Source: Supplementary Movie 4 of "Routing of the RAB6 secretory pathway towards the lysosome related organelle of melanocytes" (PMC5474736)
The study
The authors work on membrane traffic in pigment cells, which make melanosomes (pigment-containing, lysosome-related organelles). They ask what the small GTPase RAB6, known from the Golgi apparatus and Golgi-derived vesicles, does in these cells.

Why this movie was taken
It is part of the description of vesicle dynamics in living MNT-1 cells (a human pigmented melanoma line), with no depletion treatment mentioned. The printed label reads GFP-RAB6 and mCh-VAMP7 (VAMP7 is used as a melanosome marker). The image is a single greyscale panel; the caption describes capture of GFP-RAB6, so the grey is probably that channel, but this is not stated. Coloured dots and lines are manual tracks of individual GFP-RAB6 vesicles, drawn over the movie with ImageJ; the colours are not stated to have a meaning. Spinning-disc confocal, one optical plane, 100-300 ms exposure. The printed clock runs from 00:00 to 00:31, apparently min:s, over 41 frames (about 0.8 s apart). Scale bar 10 µm.

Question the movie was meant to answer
How do individual GFP-RAB6 vesicles move in these cells, in which directions and how fast?

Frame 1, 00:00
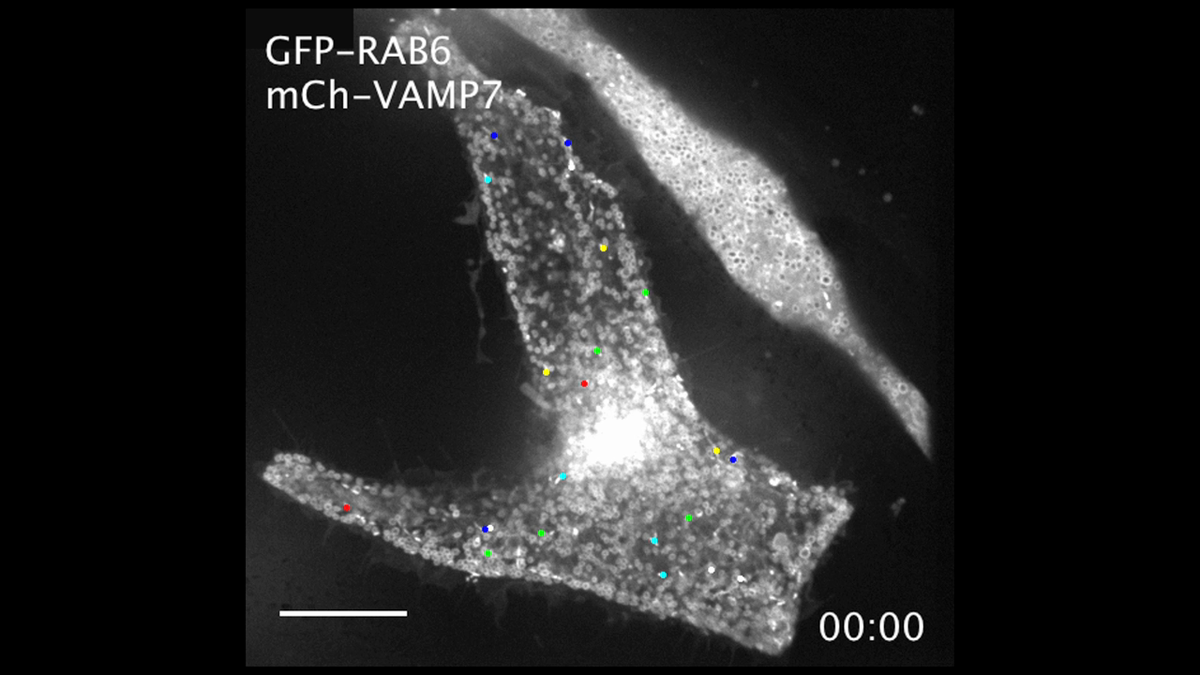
In this pigmented MNT-1 cell, RAB6 marks the Golgi and a population of membrane carriers already dispersed through a cytoplasm crowded with melanosomes, so export was probably under way before recording began. GTP-bound RAB6 sits on Golgi membranes and on the vesicles and tubules that bud from them. In other cell types the adaptor BICD2 brings dynein and kinesin-1 to these carriers (PMC11077774), and kinesins take them along microtubules toward the surface for secretion (PMC7710357). In a pigment cell, melanosomes are a second possible destination. Tracking will show whether the carriers run outward, inward or both ways, and how fast.

The cell has a saturated juxtanuclear mass, probably the Golgi with crowded membranes around it, and long extensions. Small, intense puncta and a few short tubules, the likely carriers, lie far from that mass. Hundreds of rings about 0.7 µm across fill the cytoplasm and line the cell edges. Their size and hollow centres suit melanosomes with labelled limiting membranes. GFP-RAB6 alone can outline such rings, since they appear in its channel in a companion movie of a cell whose second label is tubulin; a VAMP7 contribution here cannot be excluded. The neighbouring cell shows mostly diffuse signal with dark round holes, probably cytosolic reporter excluded from similar organelles, and a few bright puncta.

About eighteen vesicles are marked, some near the Golgi and others at the periphery. No track has length yet, so direction and speed remain unknown.

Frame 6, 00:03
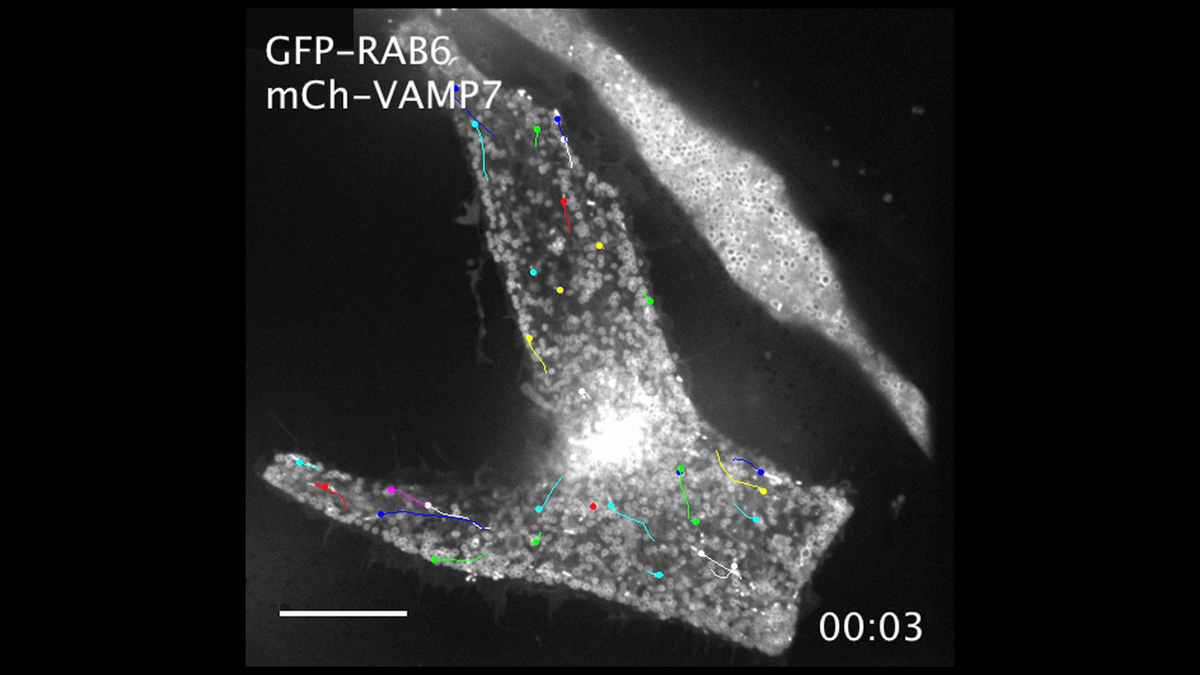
RAB6 carriers are now moving mostly away from the Golgi, as expected for post-Golgi export, and too directly for diffusion. Vesicles run toward the tips of both extensions and into the broad lobe, including one starting at the Golgi's edge. The fastest, in the lateral extension, covers about 8 µm at a steady 2 µm/s; several others average about 1 µm/s. Their straight or gently bent paths probably follow microtubules, whose plus ends usually face the periphery, making kinesin the likely main motor.

Traffic is not purely outward: at least two vesicles in the broad lobe move about 4 µm back toward the Golgi region. Dynein, or microtubules of mixed polarity, could explain this. Movement is also intermittent, since the carrier along the edge above the Golgi makes about 3 µm early and then nearly stops, while a few tracked puncta barely move.

The rings stay largely in place, so the carriers move independently of most putative melanosomes. Hand-picked tracks may overrepresent mobile vesicles.

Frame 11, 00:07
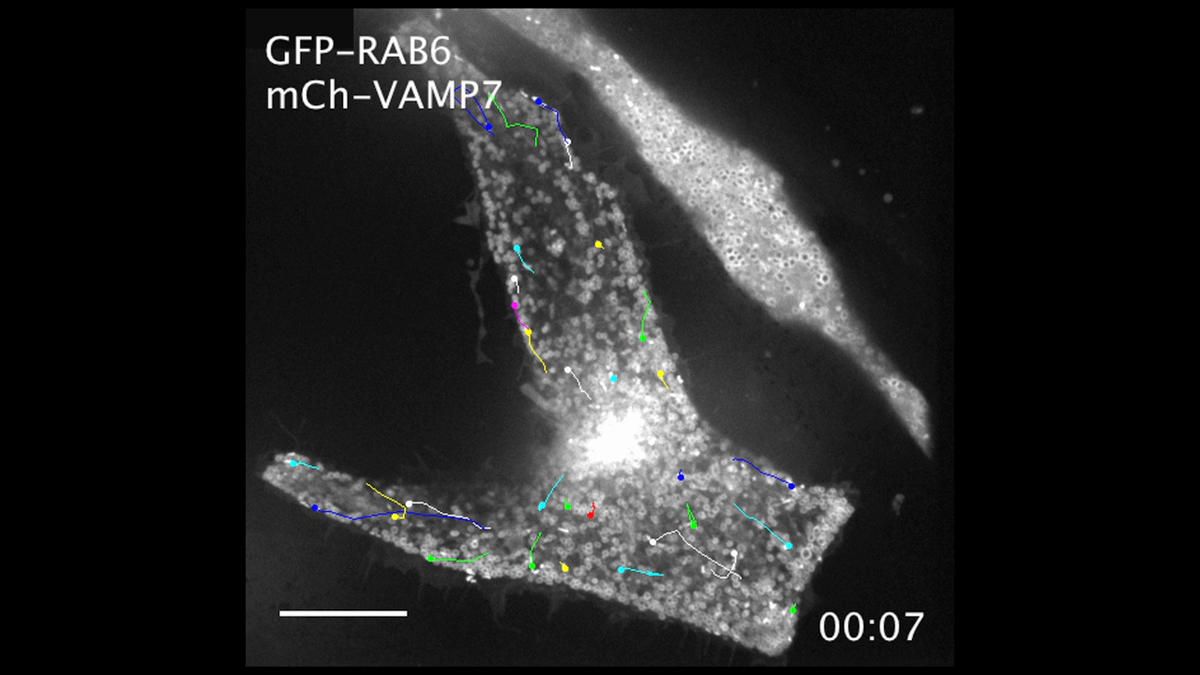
RAB6 carriers now switch between runs, pauses and reversals, so the traffic is more two-way than the early, mostly outward tracks suggested. The fastest vesicle in the lateral extension keeps about 2 µm/s for roughly two more seconds, then slows sharply short of the tip. At the end of the upper extension, a carrier that had arrived going outward turns and retraces about 4 µm. Another on that extension's far edge moves about 3 µm toward the Golgi in unequal steps.

Such reversals probably mean that kinesin and dynein alternate on one vesicle, or that it changes to an oppositely oriented microtubule; the sharp bends in several paths suit track switching. Export continues, with carriers in the broad lobe heading outward at about 0.6–0.8 µm/s.

Several tracks have ended, but fusion, loss from the optical plane and halted tracking cannot be distinguished. The putative melanosomes still mostly stay in place.

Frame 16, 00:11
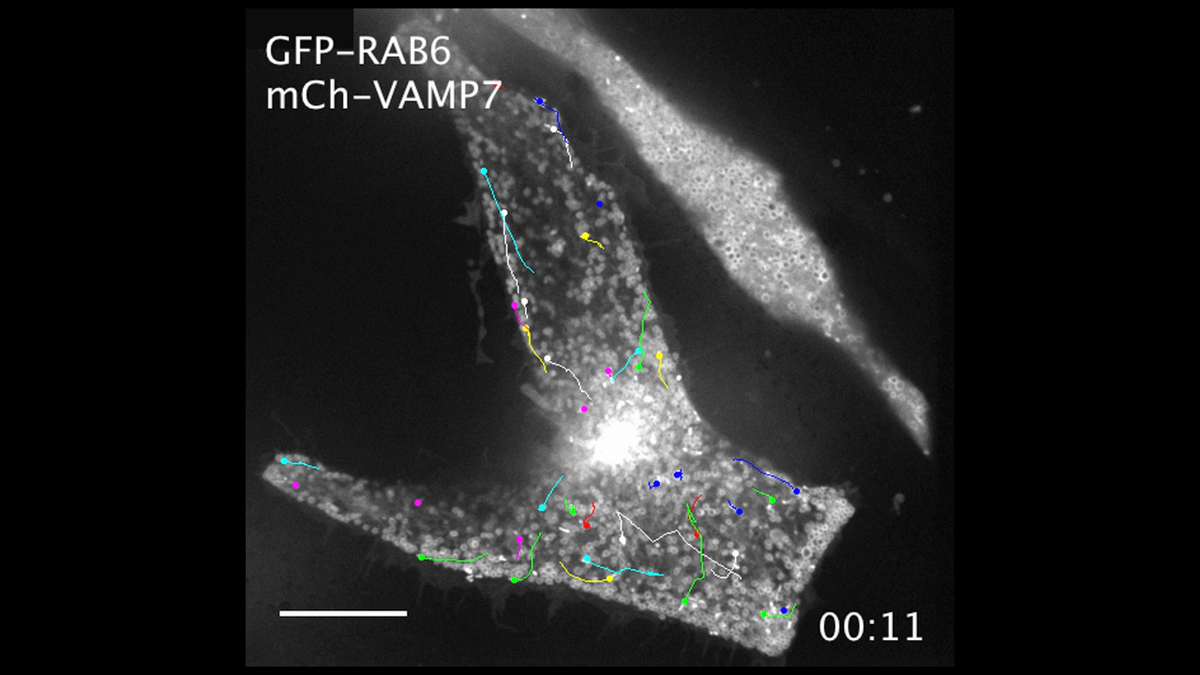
RAB6 carriers now appear to reuse the same routes, evidence that transport follows a limited set of tracks. In the broad lobe, a vesicle that had been jittering near its start switches to a sustained outward run of about 6 µm, reaching 2 µm/s or so, then bends toward the lower margin. A second vesicle follows much of its path more slowly. Two others in the upper extension run 5–7 µm toward the tip, at about 1.3–1.6 µm/s. Shared microtubules or bundles would explain this, though none is labelled.

Traffic remains two-way: in the neck above the Golgi, an outbound and an inbound carrier pass close together, so opposite motor activities operate in one region. A lobe vesicle that had moved inward reverses outward, supporting motor alternation or track switching. Near the lower margin, several carriers travel along the cell edge, so reaching the periphery does not mean immediate fusion. Others barely move, perhaps tethered or between motor engagements.

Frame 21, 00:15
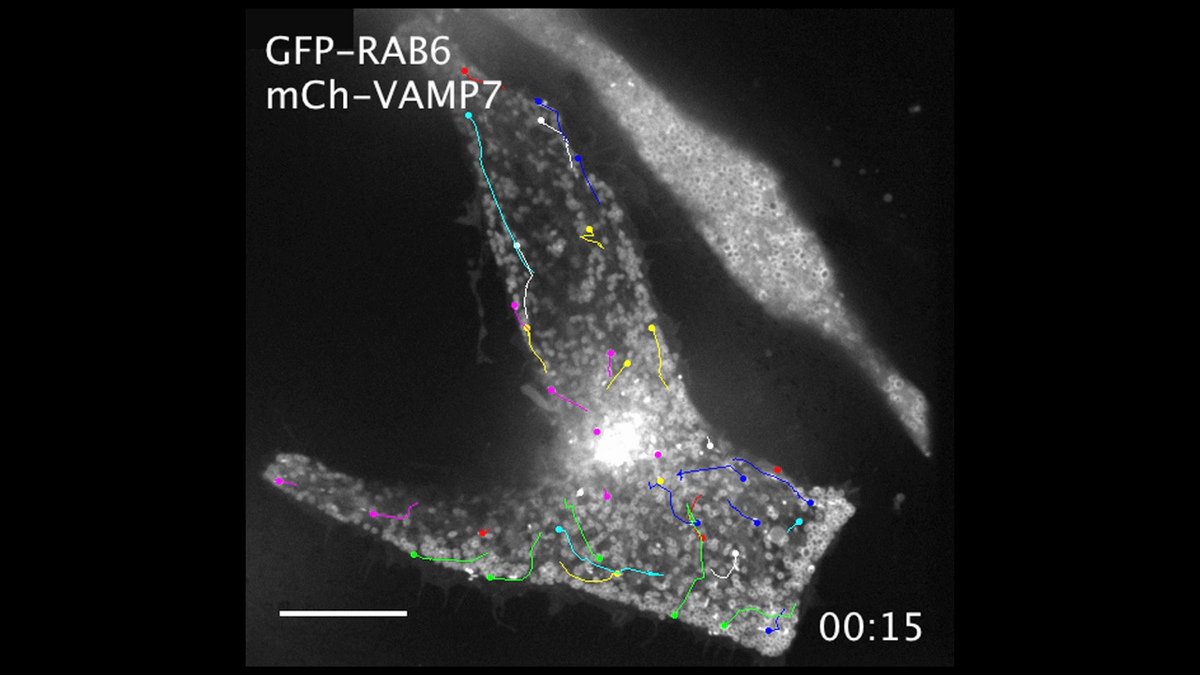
RAB6 carriers that had been idling near the Golgi now begin directed runs, so jitter there is a temporary state, probably tethering or a wait for motor engagement. Two vesicles at the Golgi side of the broad lobe each move outward by 4–5 µm. One covers about 3 µm of this in a single interval (near 4 µm/s if correctly linked), then slows. A third, farther out, bursts at about 2 µm/s and nearly stops. Average speed therefore depends strongly on time spent paused.

Outward transport dominates again: new tracks leave the Golgi toward the neck at up to 1.6 µm/s, and others advance along both extensions. In the upper extension, one carrier joins the path already taken by another, strengthening the shared-track idea. Traffic is still two-way: a lobe carrier bends somewhat back toward the Golgi, then stalls. At the lower margin, carriers keep sliding along the edge; no fusion is evident. The putative melanosomes remain largely in place.

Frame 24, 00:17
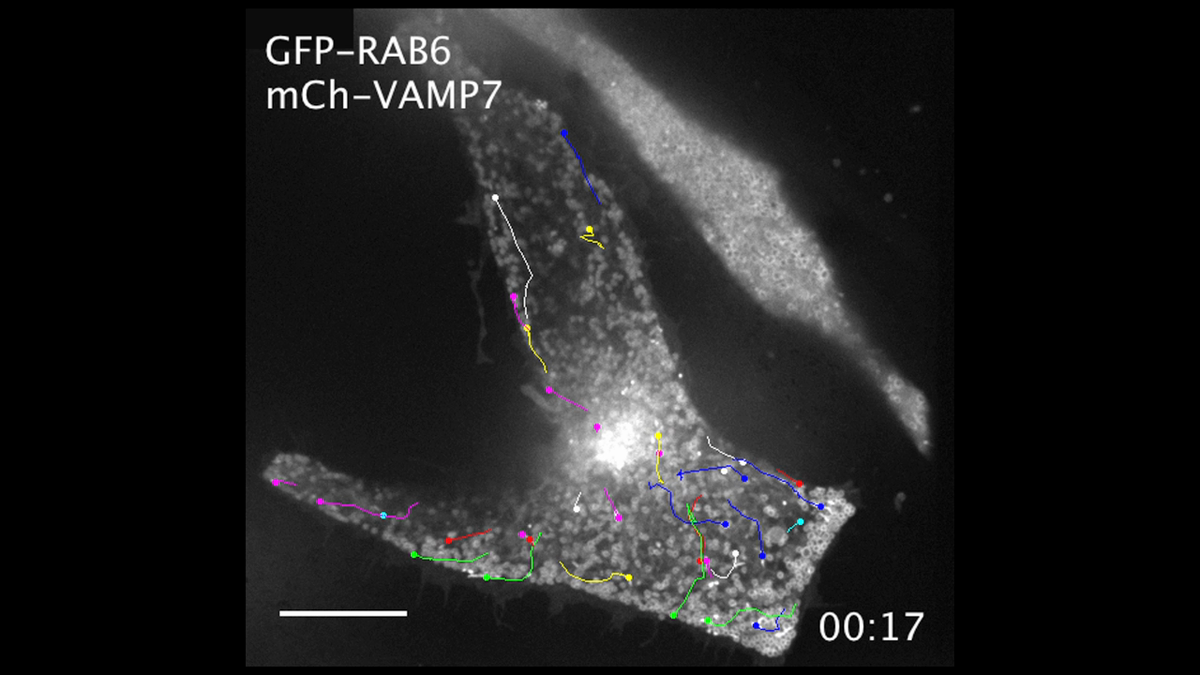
RAB6 carriers keep running outward along shared routes, now in both extensions. In the upper one, a vesicle retraces the path of an earlier carrier for about 4 µm at roughly 2 µm/s before slowing. In the lateral one, another covers a similar distance and also slows, while a newly marked vesicle appears on its path. Two lobe carriers likewise join routes already used, strengthening the case for persistent microtubules or bundles.

Motor engagement remains intermittent: one carrier runs, pauses and restarts along the lobe's upper edge, and a nearly idle vesicle in the lateral extension accelerates to about 2 µm/s. A lobe carrier turns sharply before a similar burst, probably switching track. One vesicle skirts the Golgi from lobe toward neck, so not all movement is radial.

Several tracks end after stalling, yet bright puncta remain near the end points at the upper tip and the neck edge. If these are the same carriers, they arrived and lingered rather than fused.

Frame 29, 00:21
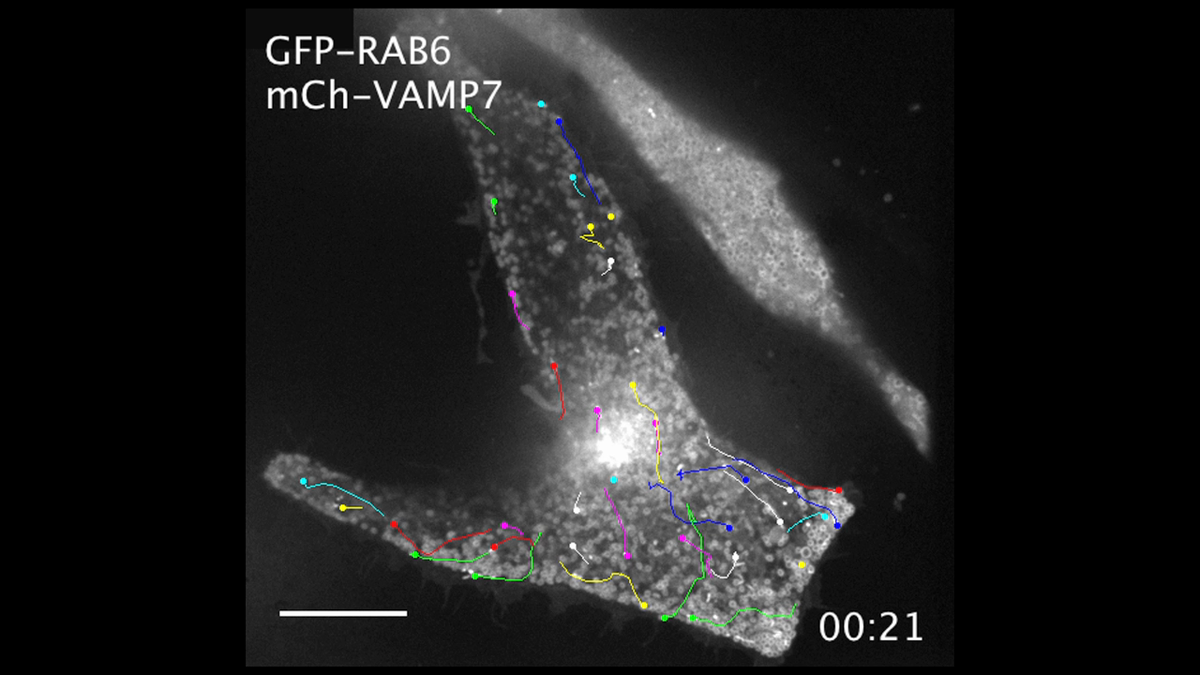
RAB6 carriers now gather at the cell's far margins, so outward runs bring them to places where they could fuse with the surface or dock at the melanosome-like rings that line the edge. In the lateral extension one vesicle covers about 7 µm, with a brief burst near 4 µm/s (if correctly linked), then slows near the tip. Two others are last tracked at that tip. A compact bright spot persists less than 1 µm from one end point but was there before, and nothing distinct marks the other. The cell is at its dimmest around now, so loss from the focal plane is as plausible as fusion. In the broad lobe, a carrier runs straight outward for 6 µm at about 1.5 µm/s, while several more converge on the outer corner. Another reaches the lower margin and stalls, probably held at the cortex or at a ring.

New carriers leave the Golgi side for the neck at about 1.3 µm/s, so supply continues. Inward movement persists: two vesicles move 2–3 µm back from near the lower margin. A sharp turn by a carrier near the end of another's route in the lateral extension again suggests track switching. The neighbouring cell still shows bright puncta, as it has from the start, probably its own carriers.

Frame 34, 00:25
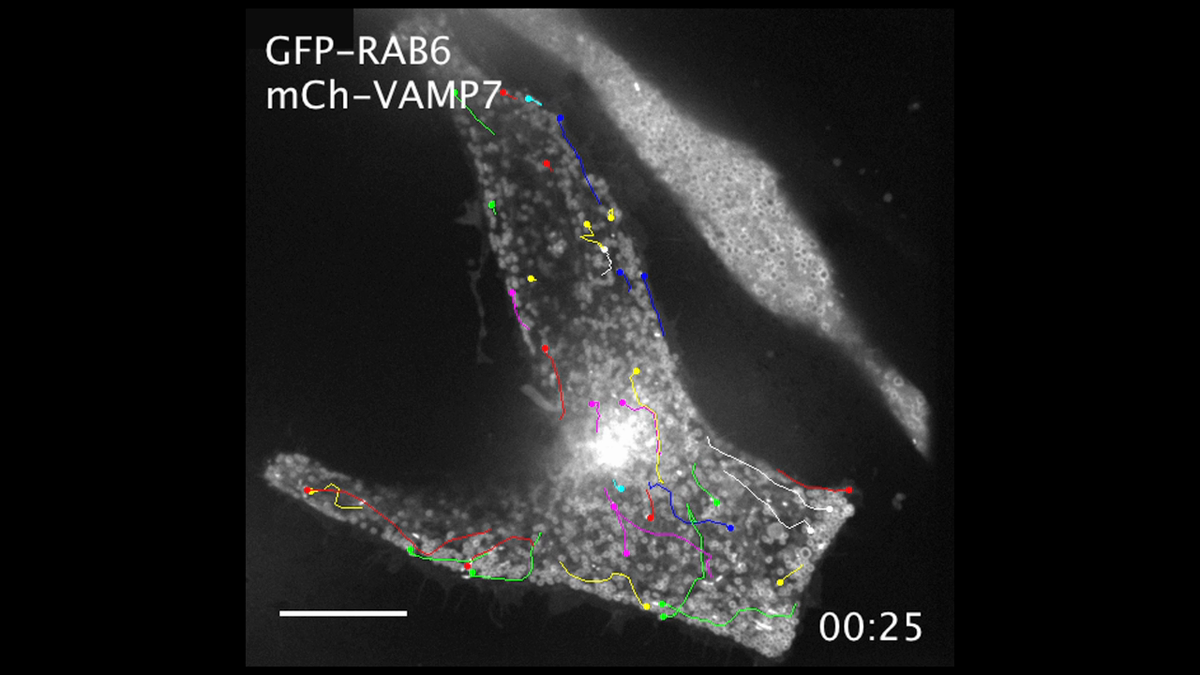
RAB6 carriers now make sustained journeys in both directions, and one inward run is as steady as many outward ones, although outward movement still predominates. This broad-lobe vesicle runs steadily back about 6 µm at 1.4 µm/s or so, ending near the Golgi. That is too long and directed for a brief motor slip, and suggests dynein or an oppositely oriented microtubule. Whether it then docks at the Golgi is not visible. Another vesicle leaves the shared route into the neck and skirts the Golgi by about 3 µm, again probably switching track.

Export continues: a stalled carrier restarts along the neck edge at about 1.1 µm/s, and a newly marked one leaves the Golgi side of the lobe at similar speed. In the lateral extension, a vesicle covers about 7 µm at 1.8 µm/s along nearly the same route as its predecessor, meeting a slower carrier near the tip. Two others advance toward the lobe's outer corner. This convergence fits preferred delivery sites, or simply shared microtubule ends; fusion is not resolved.

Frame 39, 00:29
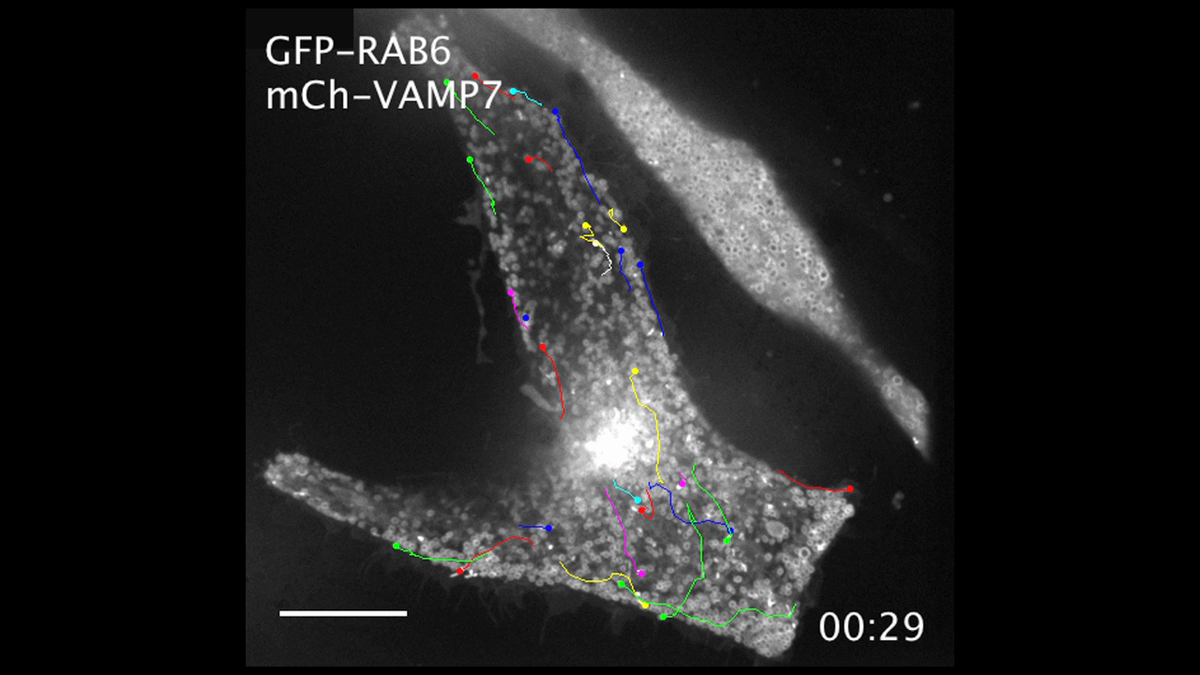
Most tracked RAB6 carriers are now paused or creeping, which shows again that fast runs are brief bouts within slow overall progress, though vesicles that stall also stay marked and weigh on this impression. The clearest switch is in the upper extension, on the edge facing away from the neighbouring cell, where a nearly idle vesicle runs about 4 µm toward the tip, peaking near 2 µm/s before slowing, probably a transient kinesin engagement. Others advance only 1–3 µm toward that tip.

Inward movement continues. A carrier that began near the lobe's outer corner adds about 3.5 µm along the lower margin, for roughly 14 µm in all, so arrival at the periphery need not commit a vesicle to fusion there. A newly marked one moves from the base of the lateral extension into the cell body at 0.6–1 µm/s.

In the lobe, an outbound carrier reaches a stalled one and slows beside it, suggesting a shared obstacle, track end or docking site. The carrier skirting the Golgi gains about 1.4 µm, then stalls. Several tracks end at the lateral tip and outer corner, with fusion still unresolved.

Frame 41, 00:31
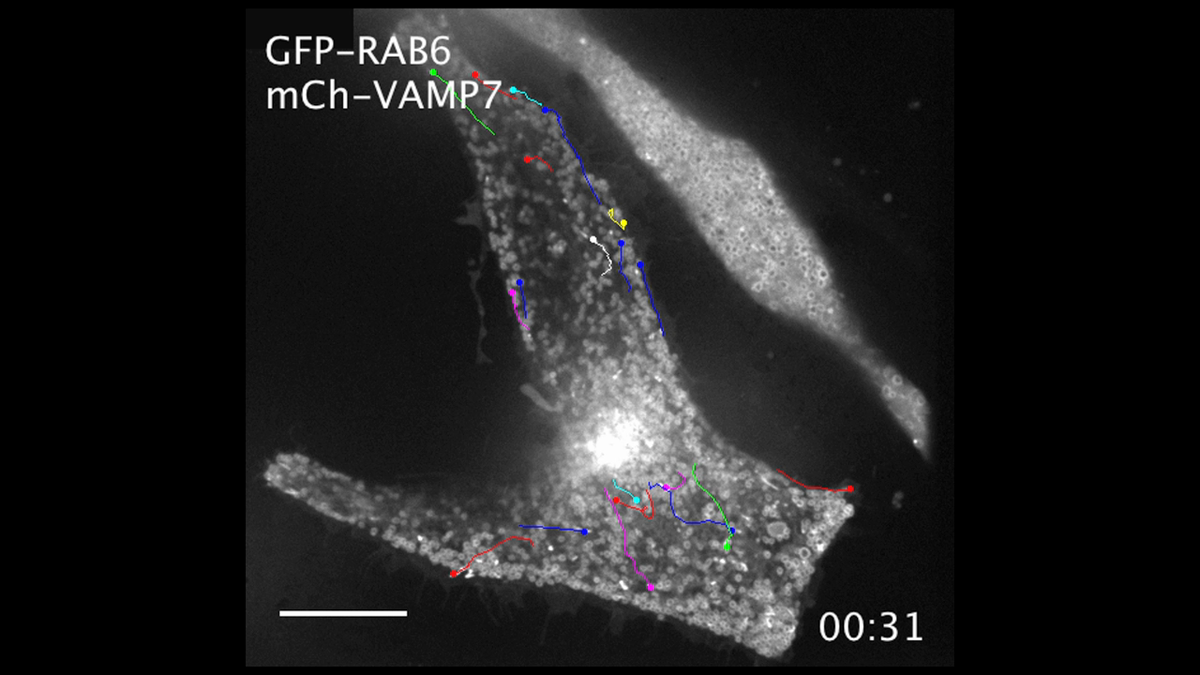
RAB6 carriers end the movie bidirectional and intermittent, with short outward runs alongside inward and tangential ones. In the upper extension, on the edge facing away from the neighbouring cell, a newly marked vesicle speeds up to about 2 µm/s toward the tip and passes a stalled carrier within a micrometre. That stall is therefore probably local, from tethering, docking at a ring or motor detachment, rather than a general block of the route.

The carrier from the base of the lateral extension covers nearly 3 µm at about 1.8 µm/s, passing beside the Golgi toward the broad lobe, so leaving an extension need not mean returning to the Golgi. Two lobe vesicles also skirt the Golgi, one at about 1.3 µm/s after turning back from an outward path, probably on non-radial microtubules.

Several margin tracks end, yet an elongated bright carrier persists near two end points at the lower margin, so lost tracks are not evidence of fusion. The putative melanosomes remain largely in place.

